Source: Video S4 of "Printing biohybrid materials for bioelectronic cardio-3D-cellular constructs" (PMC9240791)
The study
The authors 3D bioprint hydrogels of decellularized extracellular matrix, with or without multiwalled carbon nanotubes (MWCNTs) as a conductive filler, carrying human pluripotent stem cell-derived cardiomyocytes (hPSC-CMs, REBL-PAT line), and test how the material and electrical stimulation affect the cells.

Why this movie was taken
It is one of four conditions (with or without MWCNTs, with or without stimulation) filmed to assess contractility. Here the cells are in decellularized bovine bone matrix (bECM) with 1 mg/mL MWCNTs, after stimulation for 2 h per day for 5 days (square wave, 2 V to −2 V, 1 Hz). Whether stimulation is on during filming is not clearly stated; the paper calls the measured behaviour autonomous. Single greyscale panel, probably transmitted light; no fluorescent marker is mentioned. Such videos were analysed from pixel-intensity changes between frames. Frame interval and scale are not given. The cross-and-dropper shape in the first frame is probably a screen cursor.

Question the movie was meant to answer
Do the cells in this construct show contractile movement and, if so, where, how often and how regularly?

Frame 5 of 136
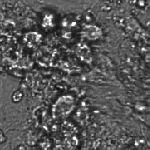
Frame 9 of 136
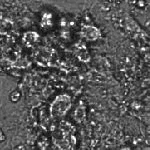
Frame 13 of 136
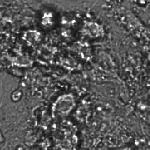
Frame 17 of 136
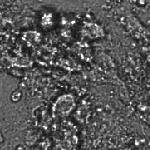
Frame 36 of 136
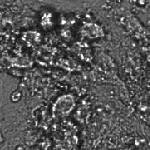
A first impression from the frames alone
Each beat has two mechanical phases: a fast gel pull, then a delayed tug of the other side toward the clear edge. Seen in frames: the granular gel is pulled in abruptly (near frames 5, 22, 39, 55, 72, 87, 105, 120). The isolated body first edges inward, then reverses and passes outward beyond its rest place, and the rim-bright body reaches its outward extreme several frames later, when the gel is still held or already returning (e.g. frames 9, 27-28, 92-93, 122-126). The lag is a sizeable fraction of the roughly 16-frame cycle and repeats on every beat checked. Established knowledge: cells well coupled by gap junctions normally fire almost together across such a small field. Inference: either two poorly coupled or serially activated groups share one rhythm, or a viscoelastic matrix passes force on slowly. A reversal in direction is harder to get from delay alone than a simple lag is.

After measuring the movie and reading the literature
Late tug in beating tissue is probably passive
On all eight beats of a printed heart-cell clump, the side away from the gel moves late and then in reverse, but the parts start shortening almost together, so this late motion is probably passive carriage rather than a second, delayed contraction.

The cells form a dense mass between granular gel on the right and a clear zone on the left, beating about every 16.4 frames. The first reader saw the gel jerk in and the clear side respond late and in reverse. That is real: on 8 of 8 complete beats the gel reaches half its pull within 0.3 frame, the rim-bright body takes 1.1 frames and peaks at 3.9, and the isolated body is drawn inward 1.0 pixel and then passes 0.7 pixel outward of rest. The left side lags the gel in 15 of 15 rows, by 0.6 to 2.0 frames. Repeated frames and tracker bias do not explain it.

What it means is less certain, and no calcium or voltage record exists to settle it. Position is a poor clock, because tissue can be carried by its neighbours; shortening is better. The two halves of the mass begin to shorten within 0.3 frame of each other in 12 of 15 rows. When I built false movies with a delayed left half, delays of 0.5, 1 and 2 frames were recovered as 0.45, 0.95 and 1.80, so a delay matching the displacement lag would have shown. Three rows differ by 0.5-0.66 frame, so a small activation delay stays possible.

I therefore infer one nearly common contraction, with passive late motion. Two passive routes fit. In the first, drag depends on speed: pulling the gel in draws the mass toward it, and the returning gel pushes it away. A one-source model of this form, tested on beats it was not fitted to, explained 77-93% of the left-side motion in the lower rows at x=26-62, against 25-79% for an instant elastic link. It is a simple curve fit, not a material model. In the second, the gel side lets go sooner. Lower-row medians show this on 8 of 8 beats, but row by row only 3 of 15 rows do so on every beat, and two rows go the other way. I first favoured this route and now rank it second.

The claim covers one movie. The only other regular beater, mmc4, moves as a block with just three scorable points. The paper's Figure 5 and Figure S11 plot one whole-field trace per sample, so regional timing is not reported. Nearest known work shows contraction and relaxation orders that differ from electrical order in flat stem-cell heart sheets, with passive stretch suggested. This is a new example of that kind, and a caution against reading poor coupling from displacement lag.

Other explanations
(1) Two poorly coupled or serially activated groups, about 20%. FOR: 3 of 15 rows (53, 62, 125) show shortening onsets differing by 0.5-0.66 frame, and the widest left strip (x=8-62, all lower rows) differs by 0.51 frame (p=0.008); at an inferred 20 frames/s that is 25-33 ms, longer than conduction at the 0.19-0.23 m/s of sheets would need over a field of about 100 micrometres (assumed, no scale). AGAINST: 0.21 frame, p=0.25, where the edge tracks best; 12 of 15 rows within 0.3 frame; delays of 1-2 frames would have been detected. (2) The passive routes A and B against each other: see best explanation; both may act. (3) Artefact (repeated frames, compression, out-of-plane motion, layers sliding at x=89-107), about 5% for the lag itself: repeated frames and tracker bias excluded; layer sliding could distort the shortening measure and is not excluded.

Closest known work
Nearest: PMC7511828 (passages read): human stem-cell heart sheets in which excitation travelled one way while contraction started at several sites and relaxation began at the centre, which the authors suggest is passively stretched. Same: order of motion does not report order of activation. Differs: flat sheets with field potentials. Left as new: a bystander body at the free edge of a printed mass that is drawn in and then passes beyond rest, with near-common shortening onset. PMC6895104 (passages read): maps strain and timing between contraction origins in beating cells; same kind of method, no such reversal in the passages read. PMC13492994 (passages read): defines strain-peak asynchrony relative to displacement peak in 670 pillar-anchored microbundles. PMC13574337 (abstract opening only): sarcomere-scale heterogeneity.

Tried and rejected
Repeated frames as cause (rejected). Tracker bias (rejected). Instant elastic single source (rejected as sufficient: no reversal; test R2 0.25-0.79 at x=26-62). Fixed left anchor (rejected). My first draft favoured unequal release alone; the row count and the one-source fit in a check went against that, so it was demoted. Vertical shortening now run: rows 62-98 shorten 1.5 px with half-rise 0.06 frame, again at onset; rows 17-62 instead lengthen by 0.65 px, so shortening is not uniform in direction. Upper rows: release difference only 0.04-0.16 frame by medians. A first flow run returned nothing and one step crashed, repeated in a check.

